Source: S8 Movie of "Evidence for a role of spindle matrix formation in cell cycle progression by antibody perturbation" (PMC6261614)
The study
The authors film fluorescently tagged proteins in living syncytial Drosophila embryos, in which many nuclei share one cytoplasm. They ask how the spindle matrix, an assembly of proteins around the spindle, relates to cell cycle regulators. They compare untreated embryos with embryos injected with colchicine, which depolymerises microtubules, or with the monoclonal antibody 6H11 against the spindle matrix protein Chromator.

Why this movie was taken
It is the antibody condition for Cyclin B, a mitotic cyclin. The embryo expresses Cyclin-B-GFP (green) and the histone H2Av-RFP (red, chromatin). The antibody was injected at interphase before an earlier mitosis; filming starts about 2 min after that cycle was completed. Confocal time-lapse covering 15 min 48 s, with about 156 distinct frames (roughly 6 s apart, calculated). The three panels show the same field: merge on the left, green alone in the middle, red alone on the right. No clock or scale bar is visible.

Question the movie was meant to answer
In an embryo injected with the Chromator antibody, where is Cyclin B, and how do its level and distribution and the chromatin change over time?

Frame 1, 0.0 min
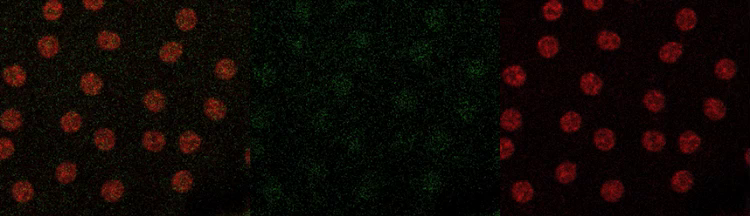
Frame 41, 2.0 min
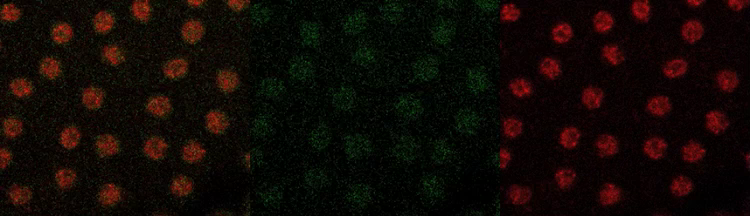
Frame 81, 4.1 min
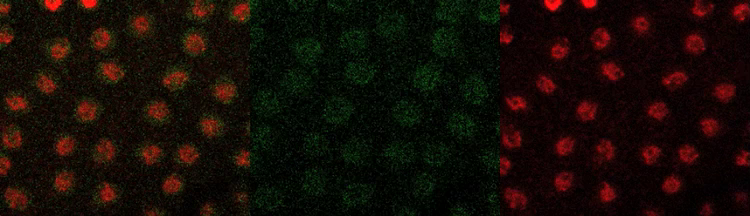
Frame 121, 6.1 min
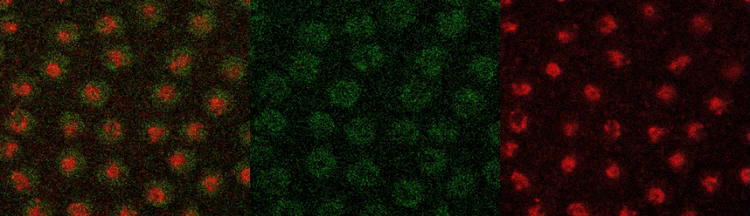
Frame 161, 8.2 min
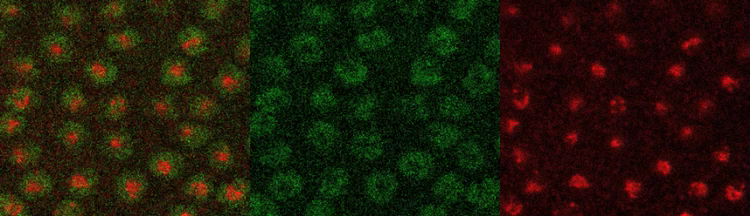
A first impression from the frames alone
The Cyclin B compartment grows well beyond the original nucleus while chromatin shrinks inside it. Frames: by eye, the Cyclin B domains at 9-12 min are about one and a half times as wide as the H2Av-filled nuclei at 0 min, while the chromatin clumps become smaller than those nuclei. Chromatin withdrawing inside a nucleus of fixed size would not explain this. Known: import through an intact envelope enlarges nuclei, and interphase nuclei normally grow in these cycles. Inference: nuclei keep importing and swelling after their chromatin has condensed, so nuclear growth and chromatin volume are uncoupled. That favours a closed envelope over a simple perinuclear pool. A perinuclear shell or a more equatorial optical section could exaggerate the growth.

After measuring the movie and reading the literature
Arrested fly nuclei enlarge while chromosomes condense
In a fly embryo given an antibody to Chromator, all 11 nuclei that could be paired ended with a Cyclin B domain 1.25 to 1.66 times as wide as their original chromatin disc while the chromosomes shrank to a clump, but an uninjected embryo shows a similar change before its nuclei divide, and the paper itself reports the enlargement.

Two limits first: only one optical plane was filmed, so nuclear volume is not measured, and no control-antibody movie was measured. Within those limits the first reader's observation holds. In S8, 11 of 11 nuclei that could be paired end with a Cyclin B domain wider than their original H2Av disc (mean ratio 1.49, range 1.25-1.66). At the start both labels fill nearly the same compartment (21.1 and 19.6 px). Cyclin B widens to 28.8 px by 6 min, x1.36 like for like, and stops; H2Av contracts to about 12 px. The signal brightens about twelvefold, but synthetic discs with early and late contrast return their true sizes, and nuclear spacing falls, so brightness and zoom do not explain it.

The widening domain is probably the nucleus. S8 has no envelope marker, but in another antibody embryo, S4, the Megator rim grows from 27.7 px (n = 34) to 34.0 px (n = 23) and later further, round a dark chromatin hole. S1 enlarges too, and S11 roughly; S14 does not, though its discs were poorly resolved and filming began late. Spacing between nuclei also changes in S1 and S4, which could mean a change of plane or flattening; at matched spacing, however, nuclei are still larger later (S1 15.6 against 20-21 px).

The further claim, swelling after condensation, is not borne out in S8. Growth runs together with condensation; from 4 min the paired change is only 7% (8 of 11 up, 2 down), and the mean is flat from 6 min, before H2Av is smallest. An uninjected embryo, S5, behaves similarly: Cyclin B 18.4 to 24.5 px, H2Av 16.1 to 10.5 px, although Cyclin B reaching the rim may inflate the last value, and x1.23 at 4.5 min is safer. The antibody therefore seems mainly to preserve a late-prophase nucleus. S1 and S4 enlarge again late, just as the field thins, so this remains open. Import as the driver is untested.

The source paper already reports the core result: arrested nuclei became 42% wider, read as evidence that replication was unaffected. Figs 1, 2 and 4 show enlarged nuclei with condensed chromosomes; Fig 5D is this movie, with only intensity plotted. Prophase swelling linked to condensation is known in cultured cells (PMC13434721), and nuclear size set by osmotic forces rather than DNA amount in fission yeast (PMC9410708). What is left is a time course and a comparison with one uninjected embryo, which make the finding more ordinary. Z-stacks with an envelope marker beyond 15 min, after 6H11 and control antibody, would settle late swelling.

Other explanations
(1) Perinuclear shell of Cyclin B outside a constant nucleus: 4%. For: no envelope marker in S8. Against: Cyclin B and H2Av are nearly co-extensive at 0 min and no inner rim is seen later; the S4 rim is not constant. (2) Rising brightness widening the apparent edge: 3%. Against: two methods and synthetic discs. (3) Optical section or flattening as the main cause: 11%. For: single plane; S4 and S1 diameters tend to rise with neighbour spacing, including S4's first phase (spacing 30.5 to 39.2 px as diameter rises 27.7 to 34.0) and the late jumps (S4 33 to 53 px, S1 24 to 29 px). Against: at matched spacing growth remains: S1 15.6 px at spacing 23.5 (2.6 min) but 20.1-21.0 px at 23.7-23.9 (16-19 min); S4 27.7 px at 30.5 (8.2 min) but 33.9 px at 33.0 (25 min); in S8 spacing falls. (4) Extra swelling after full condensation: about 20% as an addition late in S1 and S4; S8 speaks against it (flat after 6 min). (5) A growth effect specific to 6H11: not separable. S5 grows x1.33 against x1.36 in S8, but the last S5 frame has Cyclin B on the rim, which may widen the edge; at 3.6 min S5 is only x1.14 and at 4.5 min x1.23. Starting phases and nuclear cycle were not matched.

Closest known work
Nearest: PMC6261614 itself (source, opened): same treatment, 42% wider arrested nuclei, shown with condensed chromosomes. Left as new: only the S8 time course against chromatin width and the comparison with uninjected S5. PMC13434721 (opened, passages): in cultured cells nuclear volume rises in prophase, proposed to follow from chromosome condensation, raising envelope tension and cyclin B1 import; same pairing of condensation and swelling, different organism, no arrest. PMC9410708 (opened, passages): fission yeast nuclear size set by osmotic forces rather than DNA amount; cites G2 nuclear growth without more DNA. PMC7608951 (abstract only): cyclin/Cdk1 knock-down arrests fly embryos in interphase; a different arrest. The triple cyclin RNAi paper (reference 13 of the source) was not found in the open set, so its nuclear sizes are unchecked.

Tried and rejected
Measurements that went the other way: S1 half-maximum segmentation (17.1 px at 9 min to 15.4 at 16 min) and log-intensity disc fit (18.9 to 16.3 px) suggested S1 nuclei shrink late; a contour slipping to bright chromatin explains this, and clipping the signal to shell level, with overlays checked, gives growth. S14 discs were flat (24.0 to 25.5 px) with wide scatter. S4 rim fell to 29-35 px after 31 min with spreads of 7-13 px because rims no longer filled (overlay). S5 whole-field segmentation included the bright embryo edge and was replaced by interior nuclei. S11 segmentation merges crowded nuclei late; its rise, 11.3±1.6 (8 min) to 15.1±2.5 px (21 min), is used only as rough support with the frames viewed. Zoom rejected in S8.

